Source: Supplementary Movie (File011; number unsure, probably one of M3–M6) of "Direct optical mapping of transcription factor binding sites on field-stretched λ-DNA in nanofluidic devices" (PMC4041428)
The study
The authors use an electric field to stretch single λ-phage DNA molecules in shallow fused-silica nanoslits (60 nm deep in the main device) and image where quantum-dot-labelled E. coli RNA polymerase sits on them. This is done in vitro; no cells are filmed.

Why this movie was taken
It is a control for surface passivation of the channels; the observation buffer described contains PVP and Tween 20. Text in the opening frame labels the nanoslit (upper centre), bonded regions on either side, and the microchannel (bottom strip); a dashed line marks the micro-nano junction. Green is λ-DNA stained with YOYO-1. Anti-mouse IgG quantum dots (655 nm) are also present, probably the magenta signal. An electric field drives molecules toward the slit and stretches DNA into it; its timing here is not stated. Epi-fluorescence, single view, 150 frames; frame interval and scale are not given.

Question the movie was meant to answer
Do DNA and quantum dots stick non-specifically to the nanoslit surfaces, and how do they behave at the junction and in the slit over time?

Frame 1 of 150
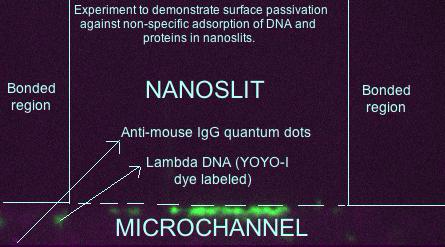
Λ-phage DNA molecules, stained along their backbone with YOYO-1, are massed at the entrance to the nanoslit, and almost all have yet to enter it. Each is a 48.5-kilobase, negatively charged polymer that in free solution crumples into a coil roughly a micrometre across. A slit about 60 nm deep, close to DNA's persistence length, robs that coil of most of its conformations, so entry carries an entropic cost that an electric field must overcome; once inside, the field can stretch the molecule. The quantum dots carry anti-mouse IgG, which should have no specific partner on λ-DNA, so they act as a protein probe for sticky walls. PVP and Tween 20 are there to mask the silica, and the test is whether DNA and protein-coated dots stay mobile.

The DNA now forms a nearly continuous, crowded band along the microchannel side of the junction, with a few separate coils beside it. The slit looks almost empty, although a very faint YOYO-1 line, partly hidden by the lettering, may be one molecule already on its way in. Molecules are probably driven to the mouth and held there by the entropic barrier, although a weak field or sticking at the lip could look the same in one frame. The quantum dots give mostly a faint haze in the microchannel; the authors' arrow picks out one discrete point there, well away from the junction, and none is clear in the slit. A nearly empty slit does not yet show passivation.

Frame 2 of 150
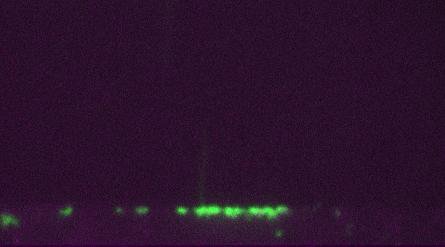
At least one λ-DNA molecule is now probably being pulled into the nanoslit: a faint, narrow YOYO-1 streak rises from the crowded band, straight along the slit's axis. The likely route is that an end or a loop of a coil slips across the junction, and once enough charged backbone is inside, the field's pull outweighs the entropic cost and draws in the rest; for a nanochannel, that threshold has been estimated at roughly 3,000 base pairs (PMC5634460). The streak is far dimmer than the coils because its dye is spread along a thin thread, perhaps also blurred by movement during the exposure. It still meets the band, so its trailing end may remain in the microchannel. A second, very faint streak lies detached deep in the slit, probably the tail of a molecule that entered slightly earlier.

The other DNA stays outside, but separate coils have drawn up to the junction and the band has resolved into clumps. That supports a field holding mobile molecules at the barrier, rather than general sticking at the lip. No quantum dot stands out in the slit, so protein adsorption there remains untested.

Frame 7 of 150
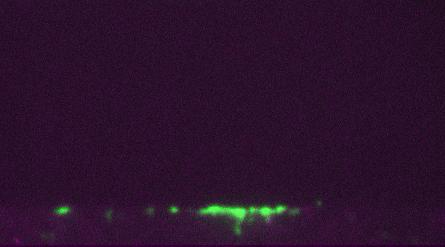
Λ-DNA molecules are crossing the junction individually, two of them at almost the same moment, and running through the nanoslit without lingering. The earlier thread pulled free of the crowd and moved deeper, while a lone coil waiting at the junction vanished as a second streak appeared directly above it, so that coil almost certainly unravelled into the slit. A third, fainter streak then followed from the crowd, and the slit is now empty again. Rapid clearance with no DNA residue is the first real sign that the passivated walls are not catching it, although only a few molecules have passed.

Entry, rather than transit, is the slow step, as the entropic barrier would predict: each thread is gone within two frames, while coils wait much longer. The microchannel keeps resupplying the junction: another coil has drifted up and compacted against it, and a large mass has joined the crowd, trailing a tail into the microchannel, perhaps several entangled molecules. The quantum dots still give mostly microchannel haze, so protein adsorption in the slit remains untested.

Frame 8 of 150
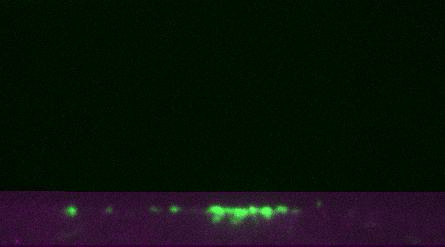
No λ-DNA visibly enters the slit over this interval; the molecules rearrange at its mouth. The large mass that arrived trailing a tail has drawn the tail up and now bulges from the crowd's microchannel side, and a second bulge has appeared beside it. The flattened band has broken up into rounder clumps. The outermost coil has rounded up too, while sliding along the junction toward the crowd. Coils that recover their shape and move sideways are not firmly glued to the lip. Entropic recoil would explain the rounding, perhaps because the pressing force eased briefly, although new arrivals could also add the bulges. A tiny YOYO-1 speck well beyond the far end of the crowd, just on the slit side of the junction, has not moved. It has flickered at that same place since the opening frames, so a bit of DNA may be caught there, or a feature of the lip may hold DNA briefly.

The quantum-dot channel's background drops across the slit with a ruler-straight edge, which is an image-processing step rather than dots leaving, so protein adsorption there still cannot be judged.

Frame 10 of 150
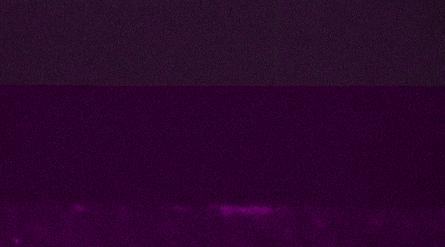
The λ-DNA has not left: the view now shows essentially only the quantum-dot channel near the junction, so the loss of YOYO-1 signal says nothing about where the molecules went. This channel reveals a diffuse band along the microchannel side of the junction, where the DNA crowd sat, with fainter patches roughly where two separate coils lay. Leakage of YOYO-1's emission tail probably explains most of it: in the authors' companion movie of a stretched molecule carrying a single dot, the bare DNA also shows weakly in this channel, at about a fifth of its YOYO-1 signal, while the dot is a sharp, bright point. The band here is smooth rather than made of sharp points, so it is not evidence that dots bind DNA.

Fainter blurs deeper in the microchannel could be mobile dots or more DNA. The discrete point the authors labelled far from the junction stays in the same place, perhaps a dot or aggregate stuck to the microchannel wall. The visible stretch of slit next to the junction holds no discrete dots, but without seeing dots pass through, that cannot yet separate good passivation from simple failure to enter.

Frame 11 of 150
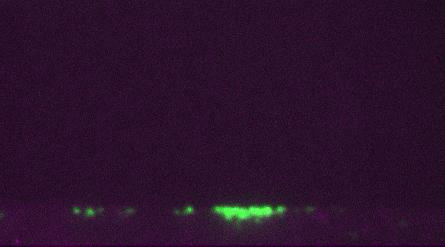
The λ-DNA has stayed piled at the nanoslit mouth: with YOYO-1 signal visible again, the crowd lies where the diffuse quantum-dot-channel band was, and separate coils lie near its fainter patches. That overlap strengthens the case for dye emission leaking between channels, though dots gathering among the DNA remain possible.

The crowd is flat and sharp against the slit but lumpy on its microchannel side, as expected if a field presses molecules onto the entropic barrier while latecomers stack behind. Several other coils, some dim and perhaps out of focus or only part of a molecule, line the same edge. No thread extends into the slit, so no entry is caught here, and no DNA residue marks the paths of the earlier crossings.

The small point deep in the microchannel holds its place again, making a wall-stuck dot or aggregate more likely. The slit shows no discrete dots, but still none has been seen to enter.

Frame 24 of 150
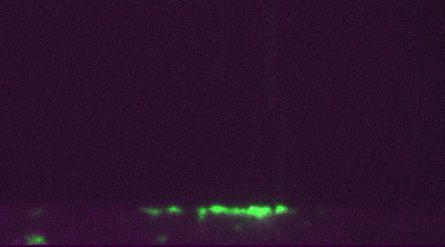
The crowd of λ-DNA is near a steady state: molecules leave into the nanoslit about as fast as the microchannel replaces them, and its total YOYO-1 signal changes by only a few per cent. Its lumpy rear flattens and the band spreads sideways, so it looks thinner without losing much DNA. Straight YOYO-1 threads keep appearing in the slit. The brightest rises from a lone coil far out on the trailing side; the coil vanishes as its thread moves deeper, so crowding is not needed for entry. Others stand above the crowd, twice in pairs, and one very faint thread rises from the speck on the far-side lip. Each is gone within two frames and none leaves residue.

The trailing coils slide steadily along the junction toward the crowd, so they are held against the entropic barrier but not glued to it. Dim coils beyond the crowd's other end also drift inward, so sideways transport already runs toward the crowd from both sides, by an unidentified field or flow. The crowd's far end barely moves. It may be jammed, snagged, or simply where the two transports meet.

The labelled quantum-dot point deep in the microchannel stays put, as a wall-stuck dot or aggregate would. No discrete dot is seen entering the slit.

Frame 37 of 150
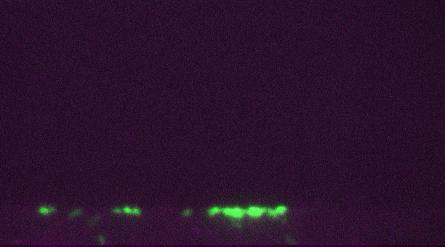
Λ-DNA now arrives at the nanoslit mouth slightly faster than it enters, so the crowd gains about six per cent in YOYO-1 signal. A loose, spread-out mass, perhaps several molecules, rises through the microchannel, compacts against the junction and slides along it toward the crowd. The coils ahead of it reach the crowd and largely merge with it, while an elongated molecule joins directly from the microchannel. Compaction on contact fits a field pressing flexible coils against the entropic barrier.

Sliding coils stop at the crowd, whose far end still holds its place. A snag, a jam, or opposing sideways flows that trap mobile molecules could each explain this.

Entry continues throughout: straight YOYO-1 threads rise from the crowd at several moments and each clears within two frames, without residue. The slit walls therefore still show no sign of catching DNA, even with a possible snag at the lip. Most faint specks in the microchannel's quantum-dot signal do not persist and may be mobile dots, whereas the labelled point far from the junction holds its place; none is seen in the slit.

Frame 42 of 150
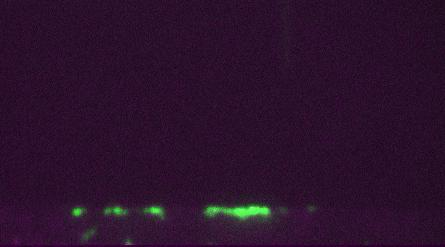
The λ-DNA at the far end of the crowd was not permanently snagged: its end clump unravels into the nanoslit. A faint YOYO-1 thread rises directly above the clump, then spans the visible slit as the clump collapses to a dim remnant, and finally its tail clears most of the slit by the next view. A leading segment probably crossed the barrier and the field pulled the rest behind it. Motion during exposure may lengthen the streak, so its length does not measure stretching.

Other threads leave from the crowd's middle and clear without residue, extending the evidence that the walls do not catch DNA. Together these losses outpace supply, and the crowd's YOYO-1 signal drops by nearly a fifth. The dim remnant at the lip could be leftover DNA or a new arrival.

Trailing coils still slide toward the crowd, while a small coil beyond the far end moves outward, away from it and toward the lip site where the speck flickered earlier. Sideways transport on that side therefore does not simply run toward the crowd, and that lip site may draw DNA of its own. No quantum dot is evident in the slit.

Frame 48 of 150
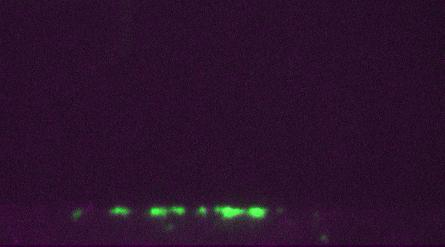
Λ-DNA keeps leaving the nanoslit mouth in single, fast crossings, and the crowd loses roughly another sixth of its YOYO-1 signal and breaks up. A straight thread rises from the crowd, still joined to it, and is almost gone by the next view. The crowd splits near where it left, so removing that molecule probably helped open the gap, though DNA shifting sideways could contribute. Other threads rise from the trailing coils, one where a dim coil had sat beside a brighter one; the dim coil vanishes while its neighbour stays. Neighbours facing much the same field thus enter at different times, as expected if entry waits on a chance excursion of a loop or end across the barrier.

Beyond the crowd's far end, the small coil that had been moving outward reaches the lip site, stands slightly on the slit side, and disappears in the next view as a faint thread appears above it. That site evidently lets DNA through.

Supply continues: an elongated molecule reaches the junction leading end first, then draws its tail up and spreads along the edge. The threads clear without residue, while no discrete quantum dot is seen in the slit, leaving protein adsorption there unanswered.

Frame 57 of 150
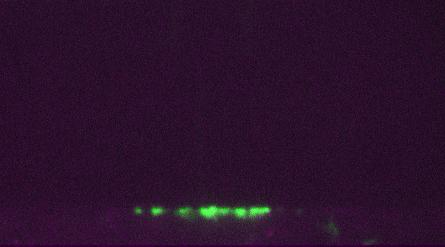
Sideways transport now packs the λ-DNA together while molecules keep escaping into the nanoslit, and the crowd's YOYO-1 signal stays roughly constant because supply and entry balance. The trailing coils slide steadily along the junction and close the gaps ahead of them until the crowd is almost continuous, and extended molecules from the microchannel join its rear. Gaps then reopen on the trailing side, probably as DNA leaves or shifts.

Entry is frequent. A bright thread rises from the trailing coils and moves deep into the slit, another leaves the crowd's trailing part, and near the end three threads stand in the slit at once, two above the crowd's leading half. All but the last, faintest ones have cleared without residue, again indicating that the walls do not retain DNA.

The crowd's leading end barely moves throughout. Beyond it, a molecule rises from the microchannel, compacts at the junction and shifts outward, away from the crowd, to the lip site; its signal stands there briefly and then vanishes under a very faint thread. This repeats the earlier crossing at the same place and suggests a local feature of the lip, field or flow that favours entry. No discrete quantum dot is evident in the slit.

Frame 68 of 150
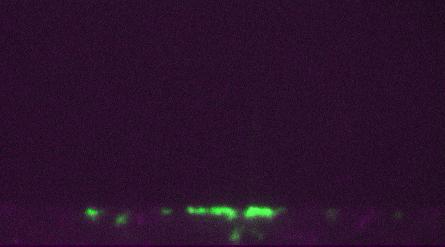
Λ-DNA now feeds the pile-up mainly from the trailing side, while on the far side it collects at the separate entry site on the lip. Trailing molecules keep sliding along the junction into the crowd. A far-side coil rises to the junction, compacts, then drifts back toward the lip site, stretches up to it and shrinks to a small remnant with a very faint YOYO-1 thread above. Both it and the remnant then go, so it probably entered. It is the third molecule to disappear in this way at that spot since the trailing end last lost DNA, which a chance location would not readily explain.

The leading clump gains bulk and edges slightly forward, while the middle pulls apart from it. Threads appear several times near the leading half of the crowd, in line with the slit, so the crowd sheds molecules while being refilled; its total signal still rises by about a tenth. A dim coil still farther out on the far side starts to drift inward along the junction.

Supply continues as a loose mass from the microchannel compacts on contact and starts sliding, with another molecule close behind. No DNA residue is evident in the slit, and the quantum-dot signal stays in the microchannel.

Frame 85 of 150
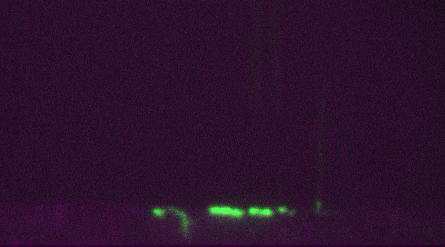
Two far-side λ-DNA coils converge on the lip site from opposite directions, one moving outward from the crowd and one inward from farther along the junction, and enter the nanoslit there. As they meet, one extends a tip across the lip; next only a small upright remnant is left, with a YOYO-1 thread running straight up the slit. The leading part of at least one molecule has probably crossed and is pulling in the rest. A similar thread arose at the same place earlier in the interval and cleared. Approach from both sides suggests that sideways transport converges there as well as on the crowd, and crowding is not required for entry.

Transport along the trailing side keeps feeding the pile-up, with the outermost coil slowing as it approaches. The crowd sheds several threads, twice in pairs, yet its total signal holds steady. Behind it, a molecule arriving from the microchannel bends along the edge, its tail still trailing.

No DNA lingers in the slit from the completed crossings. A single compact flash deep in the slit in the quantum-dot channel lasts one frame; it is not smeared as a fast-moving dot should be, so a camera event is as likely as a dot.

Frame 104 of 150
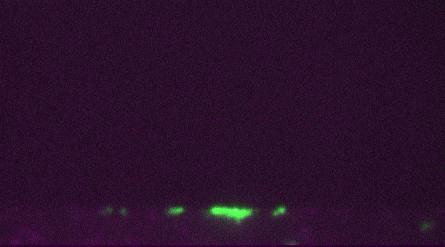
Λ-DNA at the slit mouth condenses into a shorter pile as entry and sideways packing outpace new supply, and the crowd's YOYO-1 signal falls by nearly a tenth. The upright far-side remnant and its thread have gone without residue, supporting the earlier reading that the coil was being pulled in whole. The trailing molecules slide along the junction and merge with the crowd, and three more threads appear in turn, one above its trailing part and two above its leading part. The first two are among the brightest crossings so far and clear by the next view; the third drifts deeper, its tail leaving the visible slit a view later.

The leading side of the main mass then retreats and a gap opens behind a small outlying coil, while the crowd bulges toward the microchannel. I had called that front nearly fixed; its retreat weakens a single snag there and fits a shifting balance of transport and entry.

Resupply is sparse: loose coils rise on the trailing side, and dim ones are now in the microchannel on the far side. The quantum-dot signal remains there too, as diffuse patches, so dot adsorption in the slit is still untested.

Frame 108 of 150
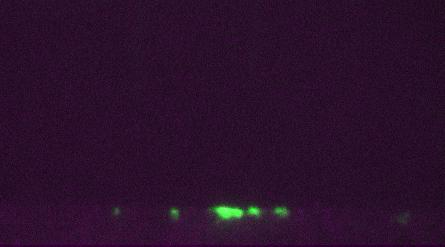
Λ-DNA molecules that looked like single coils separate into parts that then behave independently. On one side of the crowd, an elongated coil splits in two. Its dim part, nearer the crowd, stands below a very faint YOYO-1 streak and then disappears, while the brighter part stays. A detached streak shows deep in the slit at about the same lateral position, so the dim molecule probably crossed. Farther out on that side, a pair of dim coils becomes one, with a barely visible streak above that moves deeper by the next view, suggesting another entry. These were probably neighbouring molecules rather than one entangled coil.

On the opposite side, a dim piece leaves the outlying coil and slides to the crowd, where a distinct clump then stands. A coil rising from the microchannel takes its place by joining the outlier, and a more distant one drifts inward. The main mass meanwhile shortens.

Only very faint trailing ends remain deep in the slit, on their way out, and nothing is left along the paths behind them. Quantum-dot signal remains microchannel haze.

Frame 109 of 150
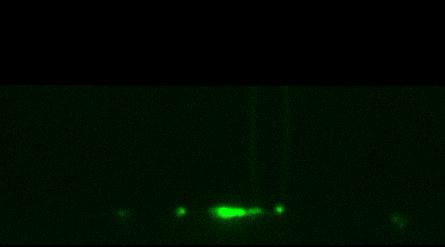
Two λ-DNA molecules, or parts of two, cross into the nanoslit almost together, leaving reduced DNA at the junction beneath each. The clump beside the crowd, brighter than the outlying coil before, is now a dim, ragged patch below a faint YOYO-1 streak. The broad outlier has contracted to a compact coil, with a second streak above the side that vanished. Because a coil had recently joined that outlier, one of the pair probably entered while its neighbour stayed. Both streaks fade before the junction and run parallel along the slit, as expected of molecules in transit under a fairly uniform field. Paired threads have appeared several times already, so independent entries that happen to coincide are the simplest explanation, though a brief rise in drive is possible.

Coils on the opposite side drift inward, and the distant coil edges toward the crowd, so inward transport continues on both sides. The quantum-dot channel is absent here, so its lost haze says nothing about adsorption.

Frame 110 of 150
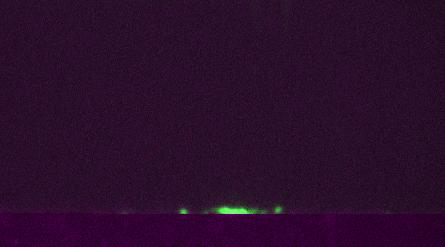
The two λ-DNA molecules in transit are leaving the visible slit: only their trailing ends remain, as two short, faint YOYO-1 streaks at its deepest edge, directly ahead of where the pair had been. Their paths behind are clear, and the ragged patch at the junction beneath one has faded almost to nothing, as expected if the molecule's remaining DNA followed its leading part. Almost the whole visible slit was crossed between two views, with no pause and no residue, which is what passivated walls should allow.

The compact coil left behind at the other entry site stays at the junction. It and the nearest coil on the opposite side both sit very slightly closer to the crowd, compatible with the inward transport already seen but too small a shift to add much.

The flat lower edge of the DNA and the missing distant coil come from a display boundary that cuts off YOYO-1 signal in the microchannel, so they do not show compression or departure. The slit's even quantum-dot-channel haze is likewise background; no discrete dot stands out, and protein adsorption remains untested.

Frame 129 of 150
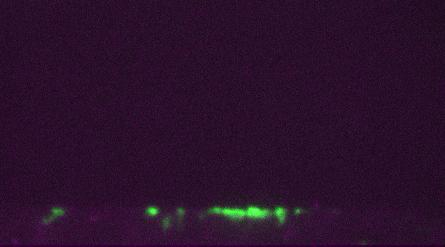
The microchannel resupplies λ-DNA faster than the nanoslit drains it, and the crowd regains nearly a fifth of its YOYO-1 signal. On the trailing side, coils slide along the junction and merge with the crowd while new molecules, some stretched with trailing tails, rise in behind them. A molecule also joins directly from the microchannel, its tail hanging before being drawn up. The main mass separates into two clumps and then closes again, so its DNA remains mobile.

At least three crossings are evident: a clear streak above the crowd spans most of the slit, a fainter one follows above the trailing side, and a third rises from the far-side lip site. There a dim coil, after drifting inward along the junction from far out, reaches the site and disappears under its thread. Another far-side coil, which rose from the microchannel between that site and the crowd, hovers there without joining either.

A tiny quantum-dot-channel speck appears at the lip site early in the interval and then stays fixed as DNA moves beneath it, apart from a short dark spell. It shows with little YOYO-1 signal, so leakage does not explain it; a dot or small aggregate has probably lodged there. DNA had already been entering at that place before it arrived. None is clear deeper inside.

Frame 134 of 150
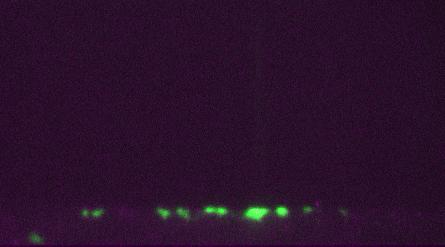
Supply, sideways transport and entry now reorganise the λ-DNA pile-up into separate clumps. The continuous crowd opens a gap, leaving a compact main mass and a smaller trailing pair; its total YOYO-1 signal barely changes, so this is mostly repacking. Two crossings are probable: a faint streak rises from the trailing part of the crowd and moves deeper, and later a second stands in the slit in line with the main mass.

A tailed molecule on the trailing side flattens against the junction, then resolves into two parts that slide on together. They advance steadily, while the coils nearer the crowd almost stop with open space still ahead. Stopping before contact fits sideways transport that weakens toward a meeting point better than a physical jam. Another molecule enters the microchannel view behind them, and a dim far-side one climbs to the junction. The coil between the crowd and the lip site starts to move outward, toward that site.

The quantum-dot-channel speck on the far-side lip stays fixed as DNA shifts nearby, strengthening the case for a stuck dot or aggregate. No discrete dot is evident inside the slit.

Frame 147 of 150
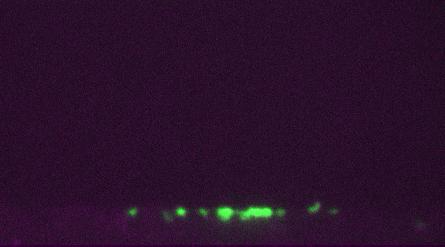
The λ-DNA pile-up exchanges molecules through every route seen so far, losing them to the nanoslit and regaining them from the microchannel. Between the crowd and the lip site, the coil that had begun moving outward extends a tip to the fixed quantum-dot-channel speck, then disappears as a faint YOYO-1 streak rises there. The coil flanking the main mass then dims sharply beneath another streak, while a third stands over the mass itself. A fourth rises from an isolated coil well out on the trailing side, which is gone in the next view. All clear without residue. Molecules rising directly beneath the mass probably join it, as it bulges toward the microchannel before flattening along the junction. Trailing coils keep sliding inward, and replacements reach both flanks.

A new coil beside the lip site now extends its own tip to the speck, on the slit side of the line of coils, where the two signals overlap. The tip may be starting to enter or may be snagged on a stuck dot or aggregate; overlap alone does not show binding, and YOYO-1 leakage adds to it. The repeated disappearances there show that the site does not permanently block DNA. The speck goes dark for a few frames and returns at the same place, as a blinking quantum dot would. No discrete dot is evident deeper in the slit.

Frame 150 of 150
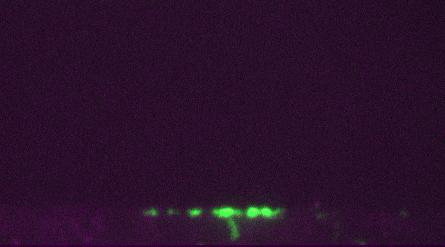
The far-side λ-DNA whose tip had reached the speck was probably entering the slit, not caught on it. Its coil disappears as a faint YOYO-1 streak stands directly above the speck along much of the slit, and the streak then clears almost completely in the next view. The quantum-dot-channel speck stays in place, so if it is a stuck dot or aggregate, it does not hold this molecule.

The microchannel meanwhile delivers a bright molecule beneath the pile-up. It first appears bent or folded, then extended, its leading part meeting the trailing clump while its tail hangs behind. Coils from both flanks keep sliding inward, and the main mass opens a gap.

The movie ends with exchange continuing: DNA accumulates at the entropic barrier yet leaves no lasting residue in the visible slit, supporting effective passivation against DNA. For protein-coated dots the evidence is weaker: none is clearly stuck deeper in the slit, but none was clearly seen to pass through.

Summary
Λ-DNA molecules behave as flexible, negatively charged coils that are driven to the nanoslit mouth but slowed by the cost of fitting into a shallow slit. Frame intervals are unknown, so times are frame numbers. At frame 1 many molecules already line the microchannel side of the junction. From the opening frames, molecules cross as faint, straight YOYO-1 threads, probably when an end or loop slips in and the field pulls the rest after it. About fifty threads are visible, sometimes two or three at once, and each clears within about three frames; waiting at the mouth is slow. The pile-up holds steady to about frame 36, loses roughly a third of its signal by frame 48, partly recovers, reaches its lowest level near frames 111–116 and regrows to the end. Coils slide along the junction toward it, mainly from one side, and more weakly from the other from about frame 15. A second, separate site on the far-side lip also draws DNA and passes it into the slit. The entropic barrier is inferred here, though λ-DNA measurably waits at nanochannel entrances in other work (PMC5634460).

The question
The movie answers this partly. For λ-DNA, non-specific sticking in the visible slit is not evident: threads appear throughout and clear without lasting residue. At the junction, coils accumulate but slide, reshape and enter, so most are delayed rather than stuck. Quantum dots give mainly diffuse microchannel signal, and the part that follows the DNA is probably YOYO-1 leakage. One point deep in the microchannel stays fixed from the first frame to the last, probably a stuck dot or aggregate, and another lodges on the lip from about frame 113. No fixed dot appears deeper in the slit, but none clearly passes through, so protein passivation there is not shown by this movie. The authors' companion movie fills that gap: streptavidin dots driven into a nanoslit are visible as many spots, and none holds its place between frames. Without an unpassivated control, the coating's contribution cannot be separated.

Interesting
First, one site on the far-side lip repeatedly lets DNA in: threads rise there at frames 12–13, 44, 55, 64, 71, 85–87, 123, 136 and 148, nearly all the crossings seen on that side. Most follow a coil reaching the site, sometimes from the crowd side, sometimes from beyond. The quantum-dot-channel speck lodges there only after six of these, and DNA still enters, so a local feature of the edge, rather than the dot, probably favours entry and later catches the dot. I am confident of the repetition, unsure of the cause. Edge imaging and entry maps without dots would tell.

Second, coils converge on one stretch of junction and often slow before contact. Opposing sideways field or flow, perhaps from electroosmosis or ion depletion at the junction, could hold them; vortices form at other micro-nanochannel interfaces (PMC6190468). I am confident of the convergence, unsure of its cause. Neutral tracers, varied salt and reversed field would help separate these.

Third, neighbouring molecules enter at different times, and isolated coils enter too (frames 3, 14, 47, 139). Entry may depend on a chance loop or end crossing the barrier, without needing crowding. I am moderately confident. Measuring waiting times against voltage, DNA length, circular versus linear form and local crowding would test this.

